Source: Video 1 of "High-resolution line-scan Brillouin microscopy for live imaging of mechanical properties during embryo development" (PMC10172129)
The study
The authors built a line-scanning Brillouin microscope, which measures the frequency shift of light scattered by sound waves in the sample as a contact-free readout of elastic properties. They combine it with light-sheet fluorescence (SPIM) and test it on living fly, ascidian and mouse embryos.

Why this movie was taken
Ventral furrow formation, a fast tissue-folding event in Drosophila gastrulation, tests the microscope on a quickly changing tissue. One living embryo, at 22 °C, expresses Gap43-mCherry, which labels cell membranes. Top: SPIM fluorescence (grey). Bottom: Brillouin shift (BS) map of the same embryo, 4.98 GHz (dark purple) to 5.30 GHz (pale yellow). Both are re-sliced views, median-projected over two slices. Each volume took about 2 min. The clock is in minutes, from -10.8 to 27.9; the authors set 0 at the start of apical constriction. Scale bars 30 µm. Embryo axes are not labelled in the frames.

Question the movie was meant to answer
Does the Brillouin shift of the tissue change during ventral furrow formation, and if so where and when?

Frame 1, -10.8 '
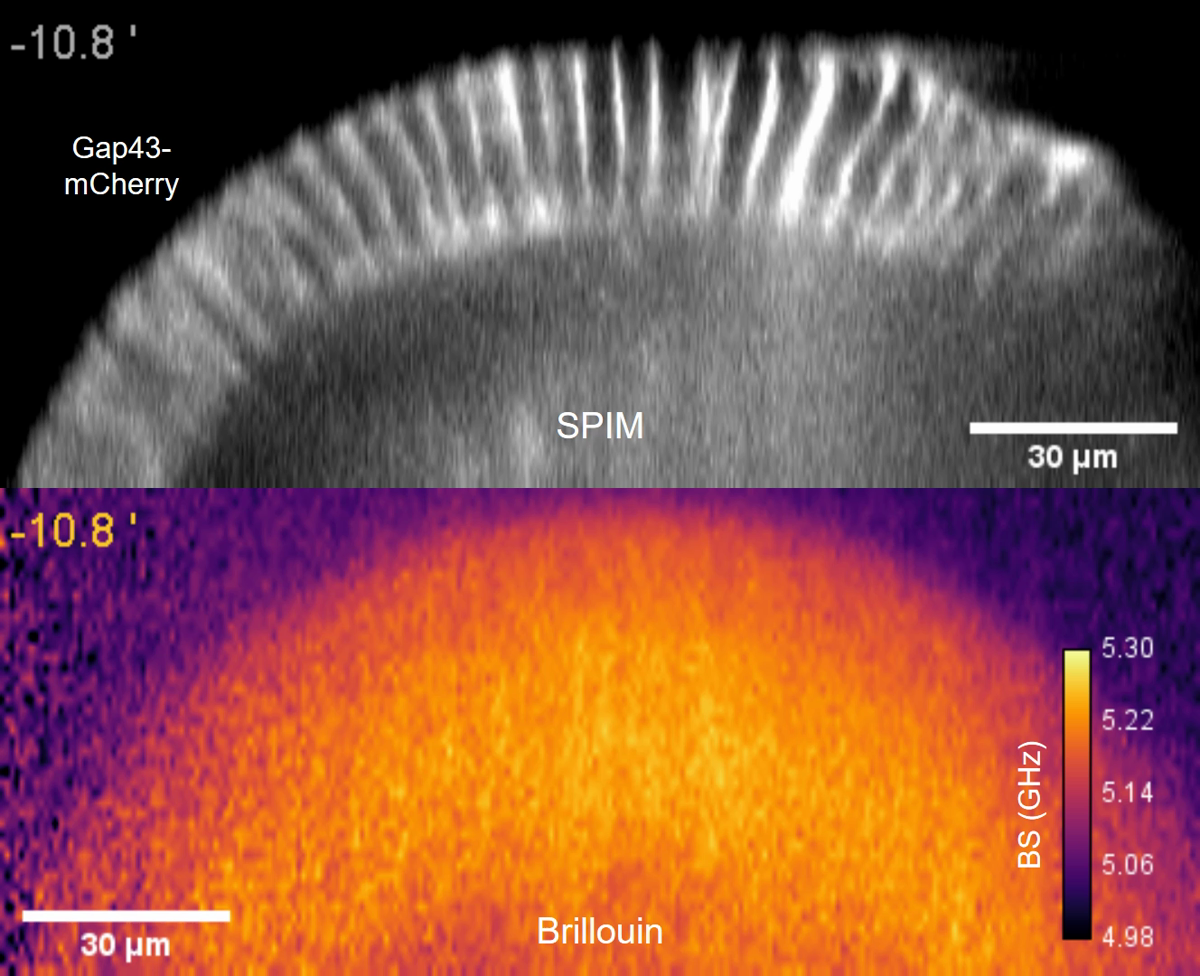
The *Drosophila* embryo is completing the change from a syncytium to a sheet of cells. Gap43-mCherry marks membranes running inward about 27 µm from the surface, separating tall columnar cells around the yolk. Brighter signal at many of their inner ends probably marks furrow canals, where cellularization closes off the cell bases.

From other work, ventral cells expressing Twist and Snail then activate Fog and T48 signalling, RhoGEF2 and Rho1. Apical actomyosin contracts, and adherens junctions transmit the tension between cells. The cells constrict apically, lengthen, then shorten as the mesoderm folds inward. The ventral midline is presumably near the top of the arc, though no axis is marked.

The experiment asks whether the tissue's Brillouin shift changes as it folds. The shift reports the longitudinal modulus at GHz frequencies, together with refractive index and density, so it is not a direct measure of cortical tension or slow tissue stiffness.

At -10.8 min, the epithelium has not begun to furrow: the apical surface over the crown is smoothly convex, with no central group of narrowed apices. The shift climbs smoothly through the cells, from about 5.15–5.18 GHz under the apices to about 5.23 at their bases. It peaks near 5.24 some 35–40 µm deep and falls again below, so no step marks the border between cells and yolk. No distinct high-shift patch marks the future mesoderm, giving a baseline for later changes.

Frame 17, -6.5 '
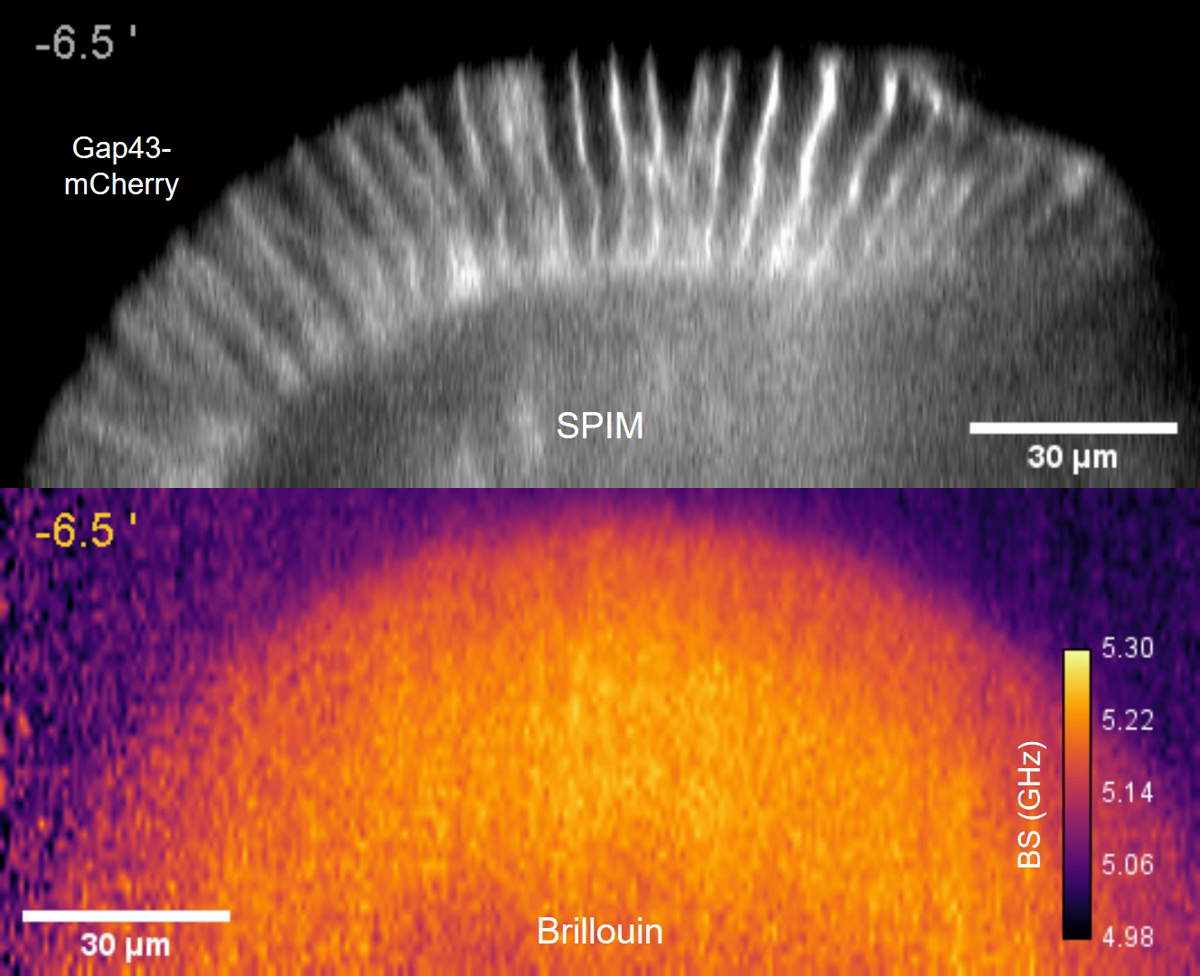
The cells are still lengthening: cellularization is finishing before contraction starts. Over the crown, the Gap43-mCherry-marked lateral membranes now reach about 32 µm below the surface, up from 27 µm. The inner front advances steadily at roughly 1 µm/min along both the crown and the visible flank. This broad advance fits furrow canals moving inward as exocytosis adds membrane to the lateral walls, rather than the later stretching of ventral cells by apical constriction.

The apices remain broad, with no central narrowing or furrow, consistent with the authors' time 0 being 6.5 min away. Myosin is not labelled, so early Fog or Rho1 signalling cannot be excluded.

The Brillouin shift shows no local rise: at each depth below the crown it stays within a few MHz of its -10.8 min value. Cells can therefore lengthen by several micrometres without a resolvable change.

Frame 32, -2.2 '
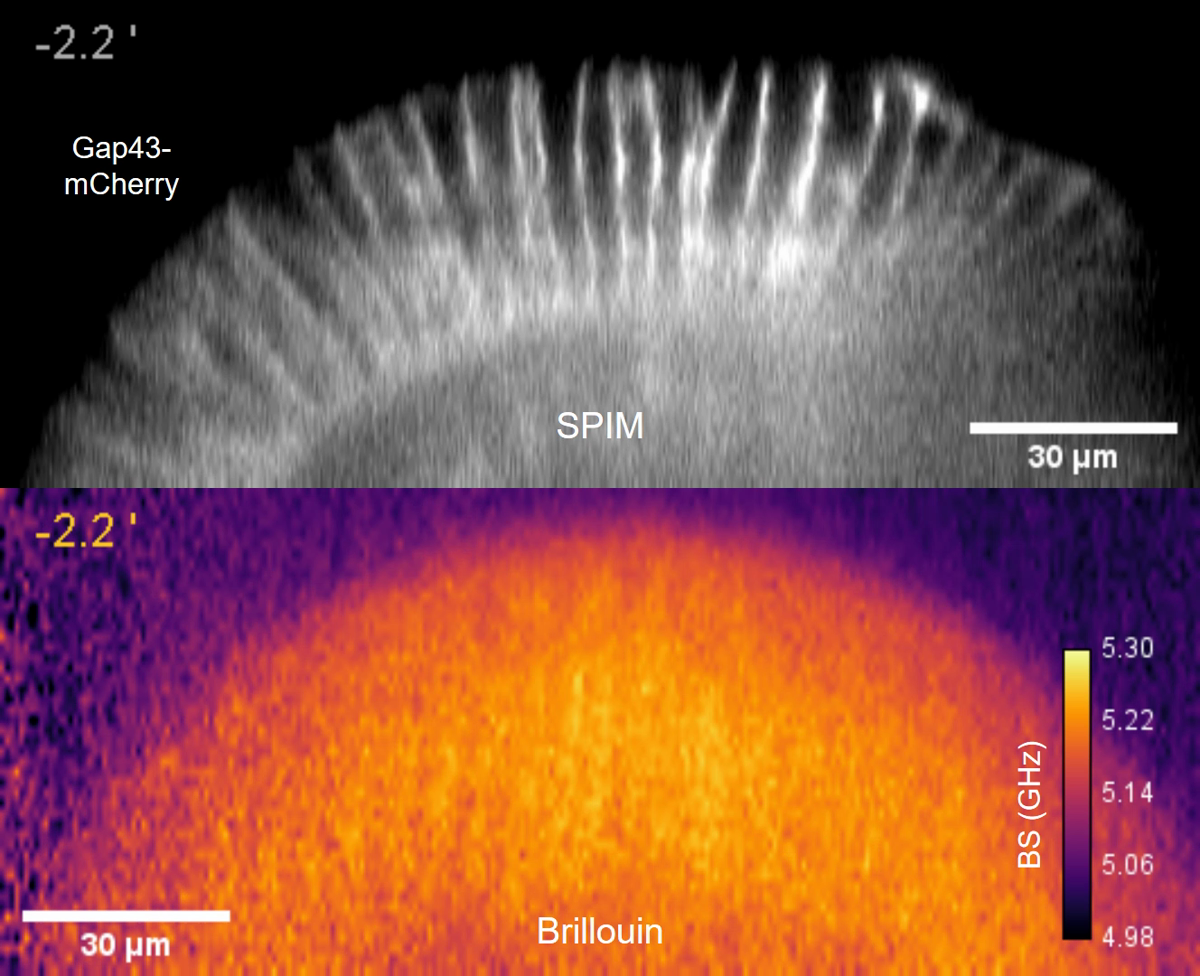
The cells are still lengthening as cellularization comes to its end, and the tissue has not yet started to fold. Gap43-mCherry membranes and their basal glow now reach about 35 µm below the crown surface. This continues the roughly 1 µm/min advance, and the left flank deepens too, so basal growth of the cells still explains it better than pulling by ventral apices.

The basal front over the crown has lost the crisp line it had at -6.5 min. Furrow canals may be reorganising as the cell bases narrow, but scattering at greater depth would blur it similarly.

Neighbouring apices remain about 5–8 µm apart, with no cluster of constricted cells. The crown sits 1–2 µm lower, but so does the flank, so this is not a local dip. Apical myosin could already be assembling, unseen.

The Brillouin shift keeps its gradient, with no rise in the cell layer above the pixel noise. Any mechanical priming before constriction is therefore not resolved here.

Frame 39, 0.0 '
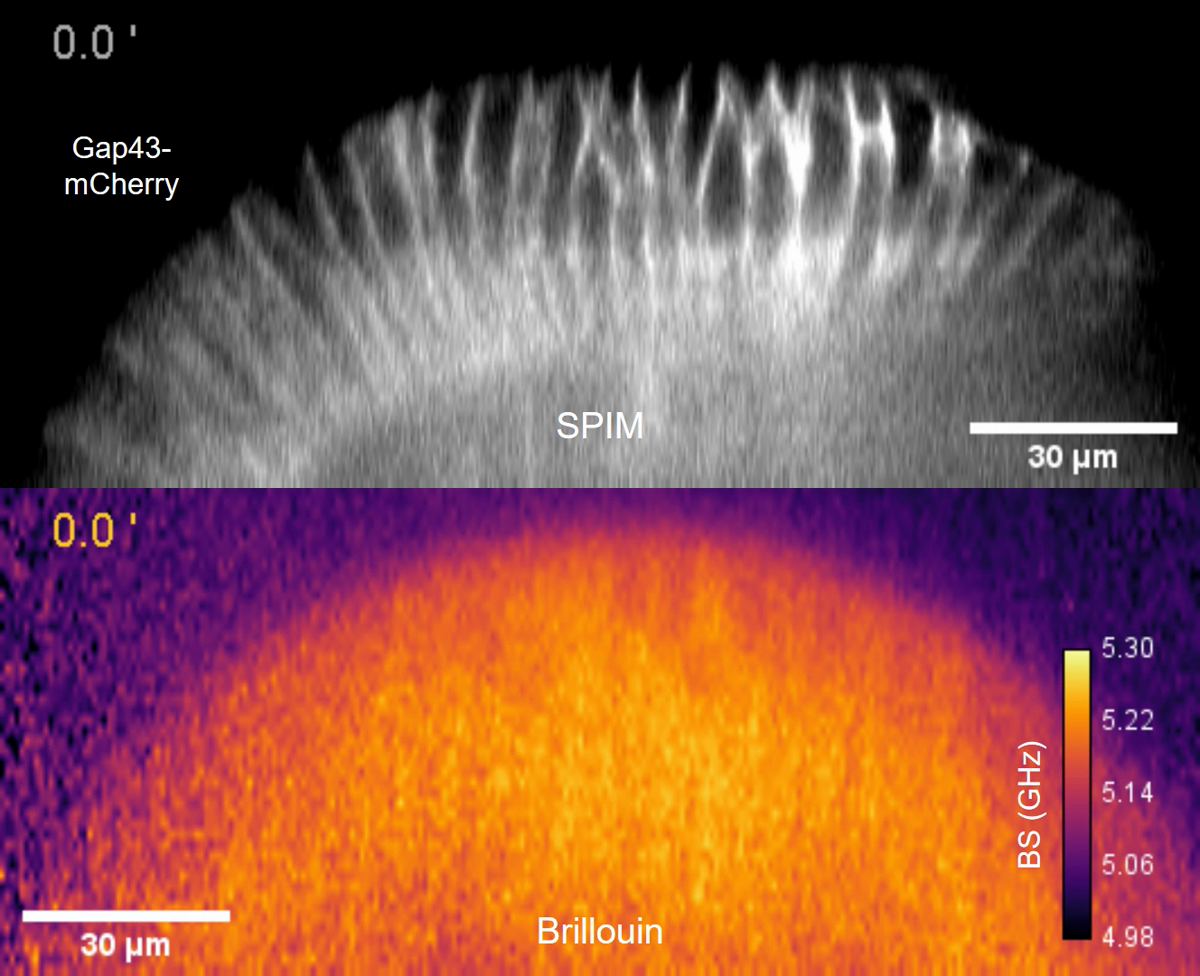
The cells over the crown are changing shape: apical constriction appears to be starting, before any fold forms. Their Gap43-mCherry lateral membranes, nearly straight at -2.2 min, now bow and converge toward the surface. Several cells are narrow near the apex and widest about 15–20 µm below it, around dark ovals that are probably nuclei. This fits actomyosin beginning to tighten the apices and displacing cytoplasm and nuclei basally. The faint basal edge of the layer lies about 42 µm deep beside the crown, so these cells are probably still lengthening. Flank cells remain comparatively straight.

Narrowing is uneven, and neighbouring apices are still mostly 4–8 µm apart. From other work, constriction begins as asynchronous, pulsed contractions, though a slightly shifted or tilted section could also produce some of these profiles. The tissue outline keeps the same convexity as at -2.2 min, so tension has not yet flattened the crown.

The Brillouin map shows faint higher-shift streaks within the crown's cell layer, but its average at each depth is unchanged apart from a few MHz near the bottom of the view. Cell shape is therefore changing before a clear Brillouin response is resolved.

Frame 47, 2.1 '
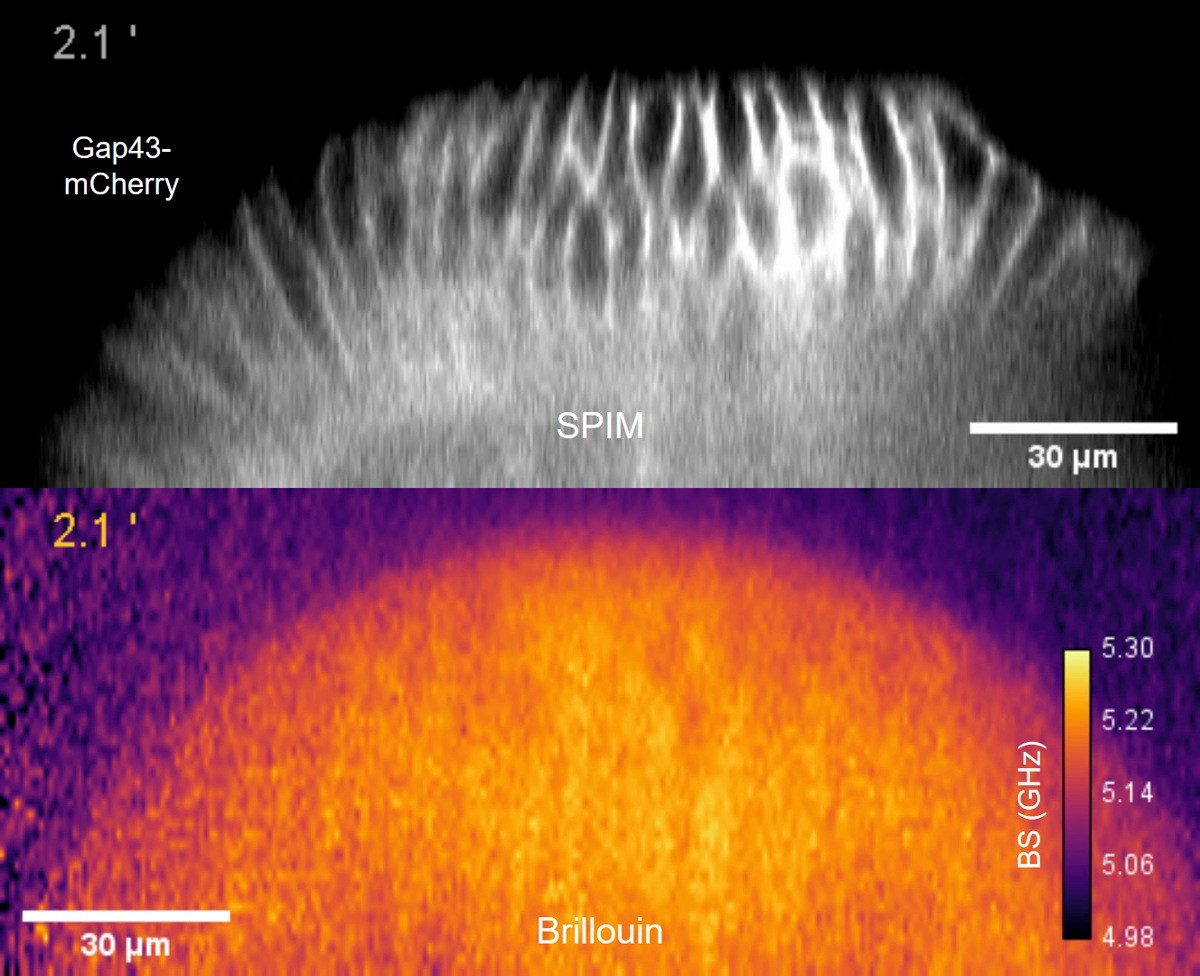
The crown cells are continuing apical constriction and moving their contents basally, but the sheet has not yet bent. Several Gap43-mCherry outlines are now narrow at the top and swollen below, with dark ovals, probably nuclei, about 15–25 µm beneath the surface; at 0.0 min the clearest ovals were shallower. This fits tightening apical actomyosin driving cytoplasm inward at nearly constant cell volume.

Neighbouring cells differ: some have deep ovals, while others keep dark, broad profiles near the apex. This mixture probably reflects uneven constriction, although a section crossing adjacent cells at different levels could contribute. The tissue outline is still as convex as before constriction, so apical tension has not yet flattened or grooved the crown.

The central crown now shows the first Brillouin rise. Between about 5 and 20 µm below the surface it climbs some 8–12 MHz, to about 5.19–5.22 GHz, while tissue at 20–40 µm and the outer layers of the flanks stay at their earlier values. The rise therefore begins in the apical halves of the constricting cells, not in the interior. From other work, the furrow's high shift likewise sits between the apical membrane and the nucleus (PMC12259986).

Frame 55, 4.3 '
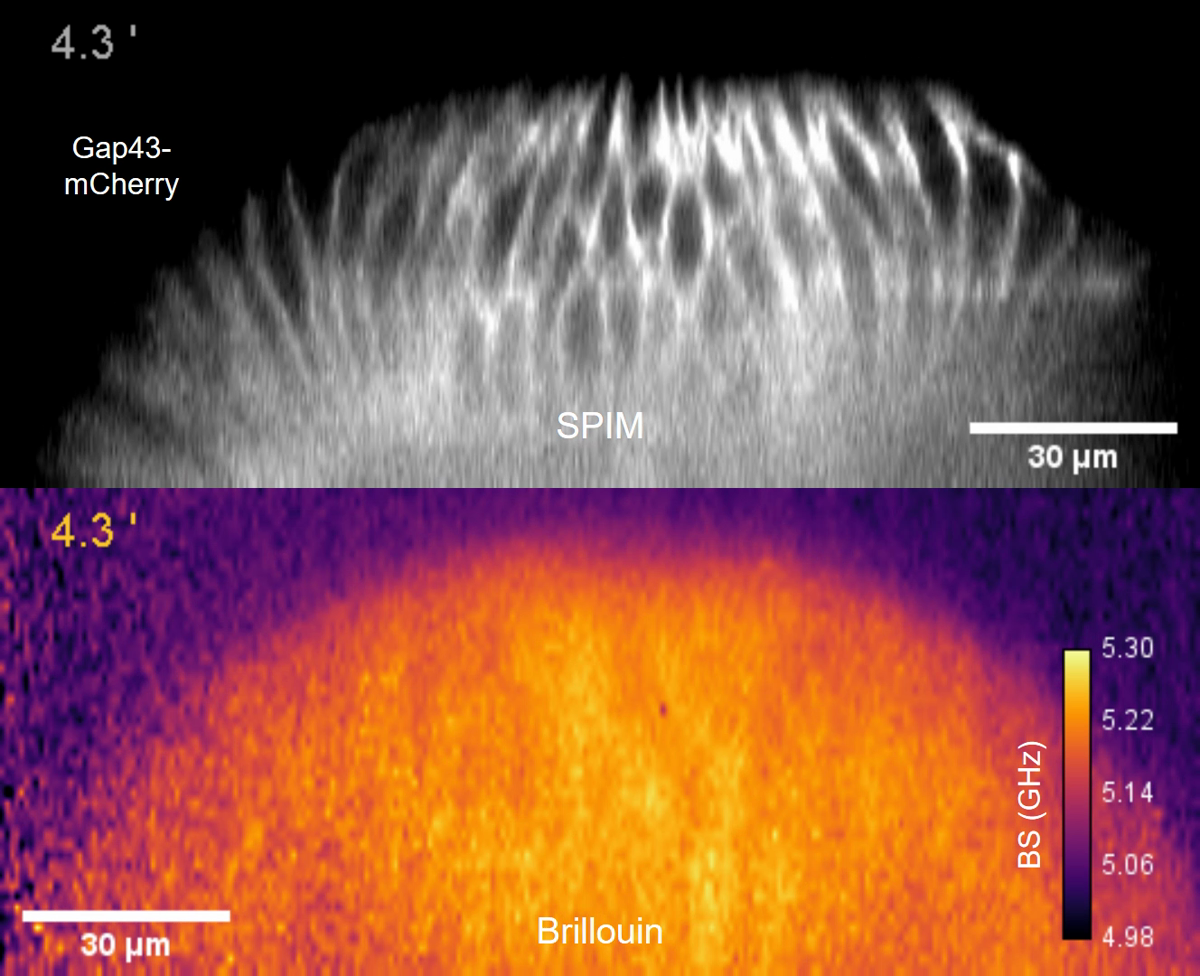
The central crown cells have moved into concerted apical constriction, and the ventral midline now shows itself. Several neighbouring apices sit only about 2.5–3.5 µm apart and their Gap43-mCherry walls crowd together, where spacing was mostly 4–7 µm before. Below this, the cells swell around dark ovals, probably nuclei. The deepest ovals lie about 35 µm below the surface, versus about 25 µm at 2.1 min, as expected if shrinking apices push cytoplasm basally and lengthen the cells.

The tension is probably reaching the neighbours through adherens junctions: cells on both sides now lean their apices toward the midline, and on one side some retain wide apices, as if pulled rather than constricting. The sheet responds as a whole for the first time: in the Brillouin map the crown's convex outline flattens within this interval, from about 3.5 µm above its sides to 1 µm, with a dip of 1–2 µm at the centre. A true furrow has not formed.

The Brillouin rise holds, at about 9–13 MHz over baseline between 10 and 20 µm deep, and spreads to the cells beside the midline. It lies beneath the constricting apices but above the deepest ovals, so it marks the stretched sub-apical part of the cells. Crowded cell contents could contribute as well as stiffening.

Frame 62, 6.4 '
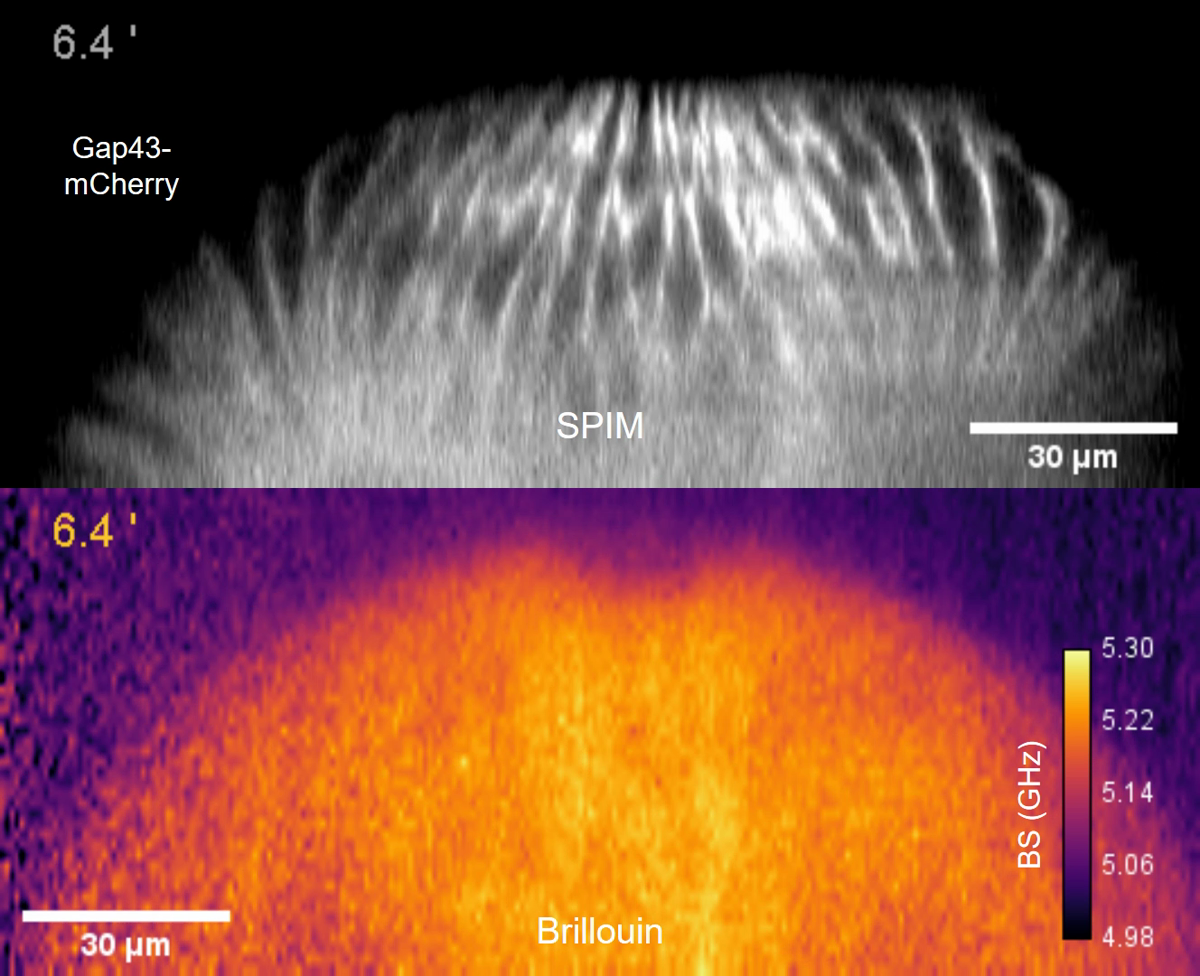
The central cells have turned their apical shrinkage into the first real bending of the sheet: a shallow ventral furrow is starting. In the Brillouin map, the tissue edge dips by about 4 µm between two rounded shoulders roughly 30 µm apart. The Gap43-mCherry surface still looks flat, perhaps because the two modalities sampled this fast change at different moments or in different slices.

More apices now crowd at about 2–3 µm spacing, and their lateral walls fan out below as wedges. The clearest dark oval near the midline, probably a nucleus, lies about 30 µm deep; a similar one was at about 22 µm. If the flank walls are correctly matched, they have moved a few micrometres toward the midline, so neighbours are probably being pulled through their junctions.

The Brillouin rise beneath the dip grows to about 20 MHz over baseline between 10 and 20 µm below the surface. At 25–40 µm the centre is little changed, so the response remains in the upper, sub-apical part of the cells. Cell crowding or the furrow's curved surface could contribute alongside a changed modulus, since part of the gain comes from measuring depth below a sunken surface.

